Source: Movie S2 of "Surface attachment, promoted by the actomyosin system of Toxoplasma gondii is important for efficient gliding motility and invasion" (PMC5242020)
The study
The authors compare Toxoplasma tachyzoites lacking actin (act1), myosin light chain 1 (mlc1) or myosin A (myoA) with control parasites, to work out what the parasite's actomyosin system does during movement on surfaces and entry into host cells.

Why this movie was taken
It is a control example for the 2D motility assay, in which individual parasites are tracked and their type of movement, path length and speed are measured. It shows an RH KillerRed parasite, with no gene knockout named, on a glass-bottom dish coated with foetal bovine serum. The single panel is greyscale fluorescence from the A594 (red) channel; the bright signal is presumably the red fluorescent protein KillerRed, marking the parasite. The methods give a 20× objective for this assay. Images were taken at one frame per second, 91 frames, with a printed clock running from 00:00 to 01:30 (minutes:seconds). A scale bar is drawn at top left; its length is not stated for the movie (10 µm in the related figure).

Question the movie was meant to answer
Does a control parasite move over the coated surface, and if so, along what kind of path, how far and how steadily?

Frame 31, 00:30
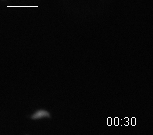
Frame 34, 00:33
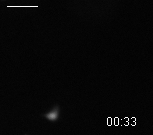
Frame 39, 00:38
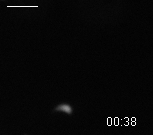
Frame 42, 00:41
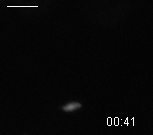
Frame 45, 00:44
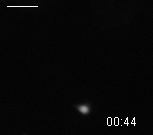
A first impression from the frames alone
The rear appears to anchor close to where the front touched down one cycle earlier, as if one foothold passes from front to rear. On the contact sheets, the front position after a swing or roll lies close to the rear position about one cycle later. The pairs are 00:30 to 00:36, 00:36 to 00:41, 00:41 to 00:46, 00:46 to 00:51, 00:51 to 00:56, 01:04 to 01:09 and 01:22 to 01:27. By eye the gap is about 1-1.5 µm if the bar is 10 µm. It is slightly larger for 00:58 to 01:04 and clearly larger around the 01:17 to 01:23 near-stall. The match survives the turn near 00:54. The notes describe a rear anchor and a pitch shorter than the body, but do not link the two. Inference: a patch of substrate contact made by the front may stay fixed while the body slides over it, then serve as the rear anchor for the next lift. Each helical cycle would then be a step on one foothold. The simple alternative is geometric: any cell whose rear follows its front, with a pitch near its projected length, gives a similar match.

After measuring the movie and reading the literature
Gliding parasite advances about one body length per roll
In one filmed Toxoplasma parasite, each rolling cycle moved the cell roughly one body length, so its rear came to rest near where its front had rested a cycle earlier; whether one sticky contact patch links the two spots was not imaged and remains untested.

The test this idea needs, seeing whether a contact patch stays on the dish, cannot be run: the movie shows only cell fluorescence, once a second, for one parasite. The other test, whether front and rear positions are matched better than geometry predicts, came out negative at the pause phase.

What is seen is this. A control tachyzoite crosses the dish by the known helical cycle. It lies in the image plane, pauses, becomes short and bright, and lies down further on. The rear then rests near where the front rested before. Over ten cycles the median gap is 0.6 to 1.9 µm depending on the outline. Eight of the reader's nine tested pairs fall between 0.1 and 1.2 µm at a 40% outline; the near-stall pair is 2.75 µm, or 0.63 µm when matched in phase.

The distance moved per cycle is firm, 5.1-5.4 µm under all eight outlines. The length of a blurred cell is not, so stride over length averages anywhere from 0.74 to 1.30. 'About one body length' is justified; an exact hand-over point is not. The closest match also depends on choosing the pause phase, which only four of eight outlines select from the first five cycles.

The match is largely an identity: at the same phase, the gap is the body vector minus the step. Swapping steps between cycles leaves it unchanged (0.66 against 0.64 µm, p=0.21). One frame earlier p is 0.02-0.09, with an effect below 0.1 µm. The cell stays over or within 0.54 µm of the shared spot, though the spot lies outside the outline in 22 of 68 frame entries. A cell following its own track would do as much.

It was not replicated. Of three other movies opened, none contains a comparable cycle.

Fig. 7c of the source paper shows this cell's centroid track; the paper plots path length and speed, not tips. It discusses front and rear attachment sites by reference to sporozoites. The nearest paper opened, PMC11631758, already describes a stationary adhesive patch over which the cell is driven, citing Pavlou and colleagues on helical Toxoplasma migration. I could not open Pavlou or Håkansson, and either may state the stride.

Verdict: a rough match is confirmed in one cell. Foothold transfer is untested, and what is left as new is a modest measurement of a known gait.

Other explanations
1. One adhesive patch made by the front serves later as the rear anchor. The decisive test, contact or traction imaging, cannot be run on this movie.
- For: at the 40% outline the next rear position is best predicted at the front tip (mean error 0.85 µm, against 0.97 at 0.9 and 1.34 at 0.8 of the tip line); the best continuously covered spot lies at the front of one pose and the rear of the next in 10 of 10 cycles; a stationary contact patch is described in print.
- Against: that best point shifts with the outline; the spot is outside the outline in 22 of 68 frame entries; no locking at the pause phase; tips rest within 0.6 µm of the pause position for only 1-5 frames; a path-following cell predicts the same.
- About 40% physically true, mostly from prior literature, and compatible with the best explanation.

2. The rear anchor forms anew near the old front position. Equally compatible; about 40%.

3. Threshold and phase selection create the closeness. True of the exact coincidence and of sub-micrometre gaps; not of the rough match, since the stride stays near 5.2 µm and the median gap is below 2 µm under 8 of 8 outlines. About 15% as the whole explanation.

4. Drift or repeated frames: no repeats; rolling motion is cell-specific. Under 2%.

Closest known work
Nearest opened: PMC11631758. It states that gliding parasites form an adhesive contact point, a stationary patch, over which the cell is driven, and models helical gliding. It cites Pavlou et al. 2020, ACS Nano ('Coupling polar adhesion with traction, spring, and torque forces allows high-speed helical migration of the protozoan parasite Toxoplasma'). Same: fixed contact, body moving over it. Left as new: at most a rough stride-to-length figure from one cell.
Pavlou et al.: not in the collection, not opened; it may already report this.
PMC3906025 (opened): summarises Håkansson's helical cycle (180° roll, apical lift, flip back). Same cycle; no stride in the passages read. Håkansson was not opened.
PMC12884444 (opened): Plasmodium sporozoites have discrete adhesion sites and rupture bonds at the rear; different organism, no helical step.
PMC4286792 (opened): ookinete helix pitch, not compared with body length in the passages read.
PMC6611640 (opened): same assay, speeds only.
PMC13104615, PMC11934331 (opened): nothing closer in the passages read.
PMC10499027, PMC5004448: could not be opened.

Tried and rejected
- My first version called the stride 'almost exactly' one body length and robust to outline. Eight outlines show mean ratios of 0.74-1.30; withdrawn.
- Phase +3 was chosen after the fact; the split-half check supports it for 4 of 8 outlines only.
- Automatic minimum-motion dwells mis-picked frame 41 (gap 2.91 µm).
- First coverage test included the scale bar; discarded and redone. The redone test uses one outline only.
- Shuffle test one frame before the pause phase: p=0.02-0.09, effect under 0.1 µm; absent at the pause. Not taken as evidence, but reported.
- Stride against length across dwell steps: r=-0.28, uninformative over so small a length range.
- Mutant movies as controls: no comparable cycle.

